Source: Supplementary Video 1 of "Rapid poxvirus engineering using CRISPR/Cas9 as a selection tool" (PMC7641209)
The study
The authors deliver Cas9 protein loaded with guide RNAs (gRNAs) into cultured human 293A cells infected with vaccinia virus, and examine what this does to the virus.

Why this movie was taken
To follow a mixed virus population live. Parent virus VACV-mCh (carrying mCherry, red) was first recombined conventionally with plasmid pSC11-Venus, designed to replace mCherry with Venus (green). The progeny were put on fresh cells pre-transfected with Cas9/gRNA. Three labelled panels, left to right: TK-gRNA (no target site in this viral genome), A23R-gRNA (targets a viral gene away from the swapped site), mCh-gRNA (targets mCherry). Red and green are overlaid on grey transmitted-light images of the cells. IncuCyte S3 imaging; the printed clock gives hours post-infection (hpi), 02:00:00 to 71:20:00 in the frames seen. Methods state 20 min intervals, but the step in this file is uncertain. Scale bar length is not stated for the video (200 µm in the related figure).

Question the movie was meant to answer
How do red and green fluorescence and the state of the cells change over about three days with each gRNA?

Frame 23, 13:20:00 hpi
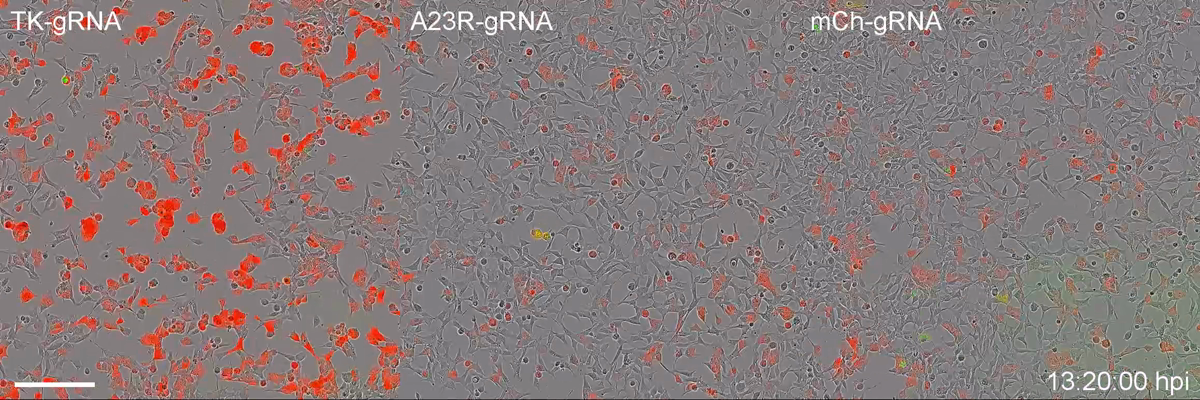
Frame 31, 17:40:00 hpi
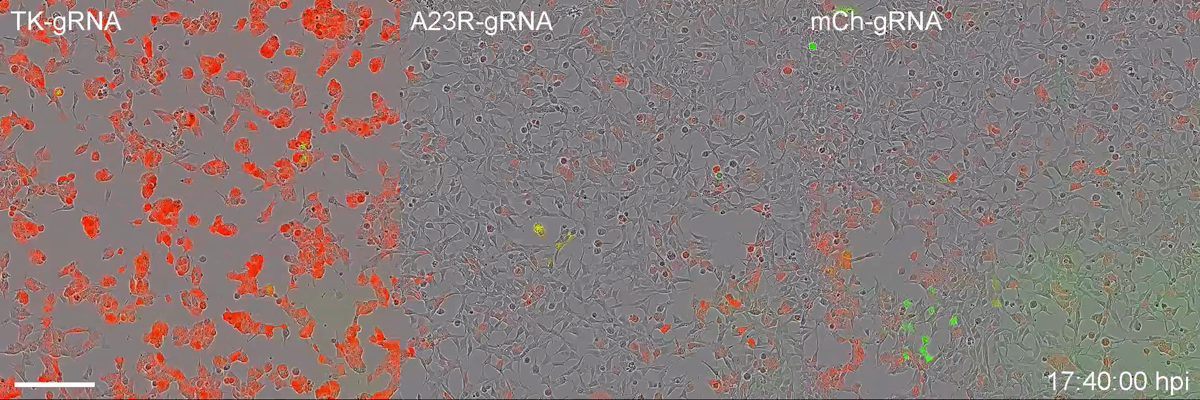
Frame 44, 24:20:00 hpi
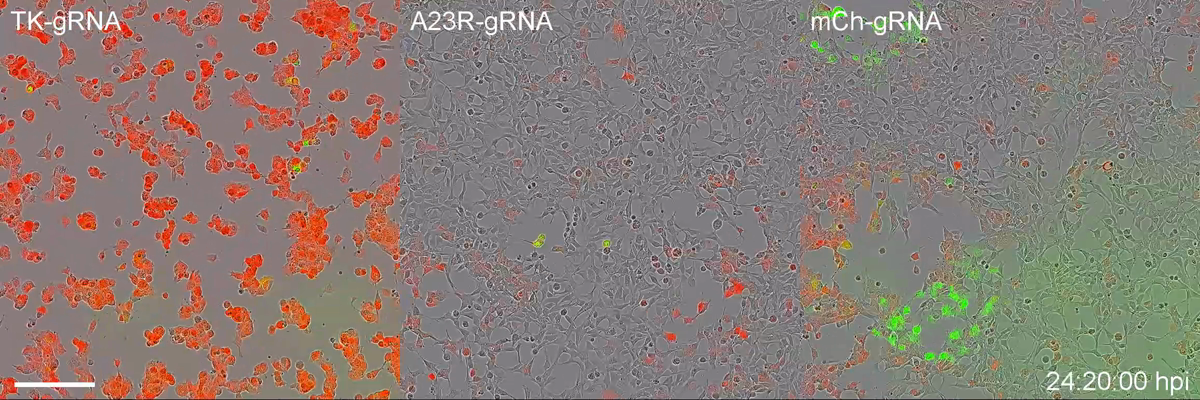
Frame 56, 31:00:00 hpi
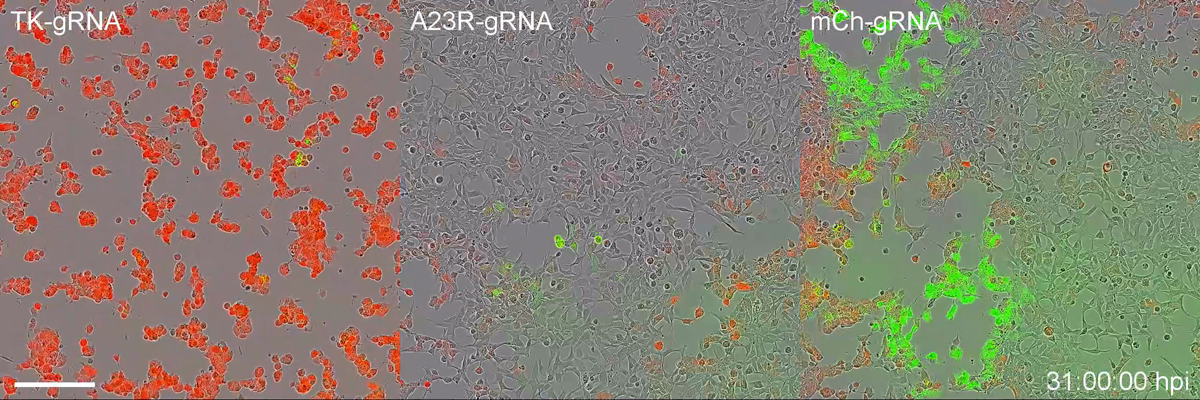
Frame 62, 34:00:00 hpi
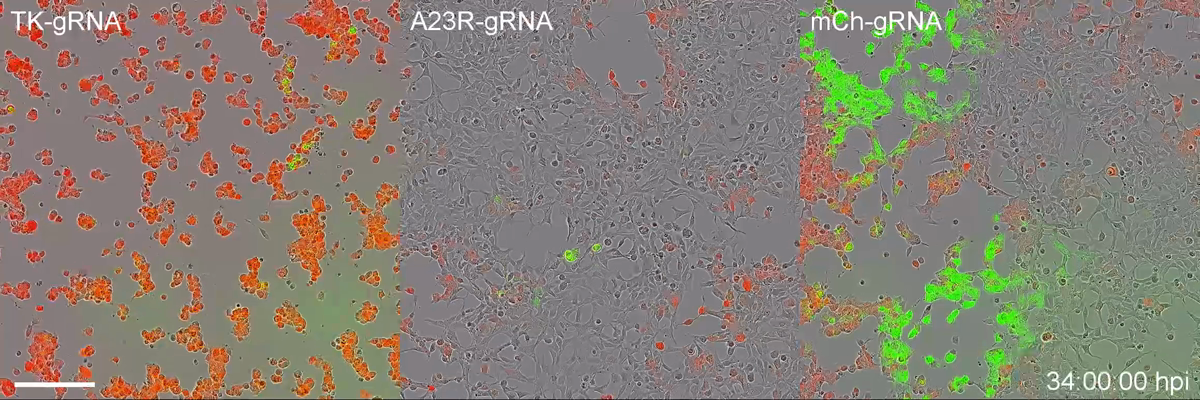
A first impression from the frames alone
Unlabelled cells retract around an early gap: possible dark virus. A bare gap is evident by 13:20 hpi beside clustering mCherry cells and enlarges over the next hours, before the Venus foci reach it. Many rim cells carry little or no reporter, yet they narrow and extend long thin processes. Earlier notes treated gaps as damage by labelled virus. In this well there is another possibility: cut and misrepaired mCherry genes could give infectious virus with no reporter. Early infection before reporter accumulates, pulling by infected neighbours, migration or transfection toxicity could look the same.

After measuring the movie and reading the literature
Early gap opens beside red infected cells
Where a gene-cutting tool attacks a red-labelled pox virus, one early hole opened between groups of red infected cells, and the dark cells on its edge do not require a hidden unlabelled virus, although staining would be needed to rule one out.

No stain or sequence identifies virus in the dark cells, so the cause of their retraction is untested. What can be tested is where the hole forms and whether its rim is truly unlabelled.

The hole is real: one gap in one well. Its site is covered at frame 15, opens at frame 17, and grows from 1,503 px at frame 23 (13:20 hpi) to 7,033 px at frame 49. Drift and repeated frames do not explain it.

The rim is mixed. The hole opens between a bright mCherry clump and a red multicellular patch. About half of the rim is near background at frames 23 and 27, yet rims of large gaps in this well are redder than distant cells: 26.5% against 13.8% at frame 23, 38.5% against 9.8% at frame 31. This fails at frame 19, and the A23R rim is red-poor at frame 23, so it is not a rule. Red sectors around the focal gap rise from 11 to 22 of 24 by frame 53, though the gap may then be partly divided.

I followed four long-process rim cells by eye. Two are red-linked: the upper one was red at frames 21-23 before looking dark, and a left spindle is faintly red and joined to the red clump. Two show no clear red; one of these lies near Venus cells. Venus touches the rim by frame 31, limiting the "before Venus" claim.

In the A23R well, where mCherry is not cut, a smaller gap also has dark thin-process cells. It shows that this look needs no mutated mCherry gene, but it is not a matched gap. Bright red area falls in both targeted wells together, so fading may be partly display scaling.

The paper itself reports reporter-null virus. Such plaques are dark and cleared (Fig 1d), about 5% there and 60% after reselection. In the experiment matching this video they are 0% in the input and 2.5% after one round. Without template they reach 13%. Dark virus is therefore possible but rare.

The nearest paper opened, PMC2794559, shows wild-type plaque-edge cells migrating and contracting 2-3 h before their reporter is detected. Ordinary infection, with reporter lag, fading or bystanders, is about 88% likely; dark virus driving this hole about 5%. The observation is partly confirmed, the interpretation not supported, and the biology already known.

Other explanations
1. Dark reporter-null virus drives this gap: about 5%. For: such virus is real and its plaques are dark and cleared (Fig 1d image); about 5% of plaques in Fig 1d, 2.5% after first mCh selection in Fig 6b, 13% with no template (Suppl Fig 4b), 60% after reselection (Fig 5b); 2 of 4 process cells stay dark. Against: 0% double-negative in the input of the matching Fig 6b experiment, so it must arise in this round, while the gap opens by 10-13 hpi beside red cells; dark process cells also in A23R.
2. Transfection toxicity: about 3%. For: all wells transfected, some rounded debris. Against: mCh bare area falls from 17.6% (f1) to 7.1% (f17) before the focal gap grows. No mock-transfected well exists to test it.
3. Thin initial monolayer or ordinary migration alone: about 4%. For: early bareness correlates with f31 bareness (rho 0.35 mCh, 0.44 A23R). Against: the focal site was covered at f15.
4. Venus infection not yet visible in some rim cells: possible for the lower cell, near Venus by f31; counted within the ordinary explanation.
5. Overlay scaling: cannot create the gap, which is in transmitted light, but may make weakly red cells look dark.

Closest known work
Nearest: PMC2794559 (opened). Same: WR plaque edge cells migrate and contract about 2-3 h before fluorescent reporter, with central clearing from lost adhesion and migration; F11-dependent. Different: BS-C-1 cells, no Cas9, YFP-A3 reporter. PMC7641209 (source, opened): counts reporter-null virus from mCh-gRNA; does not link it to a gap. PMC5425256 (opened): F11 drives infected-cell contraction from 2 hpi. PMC13705586 (opened): secreted VGF and signalling in uninfected cells, larger plaques; no gaps. PMC10249495 (abstract only): proteomics of virus-induced migration. Left as new: only the location and time course of one gap; no new biology.

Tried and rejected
First red mask (red minus green, global median) was distorted by green haze; replaced by red minus blue with local background. The first rim script failed on array shape and was rerun. 'Gaps form where early red was' as a rule: weak in mCh (rho 0.25 at f31), absent in A23R (-0.04), so rejected. TK rim was only slightly redder than its cells (dark fraction 0.39 vs 0.47 at f23). The claim that the A23R well is decisive was dropped as too strong. Followed cells were traced by eye over 20-40 min steps, unblinded, N=4; no automatic tracking. Focal gap centre shifts after f49, so f51-55 rim values may describe a partly divided gap.

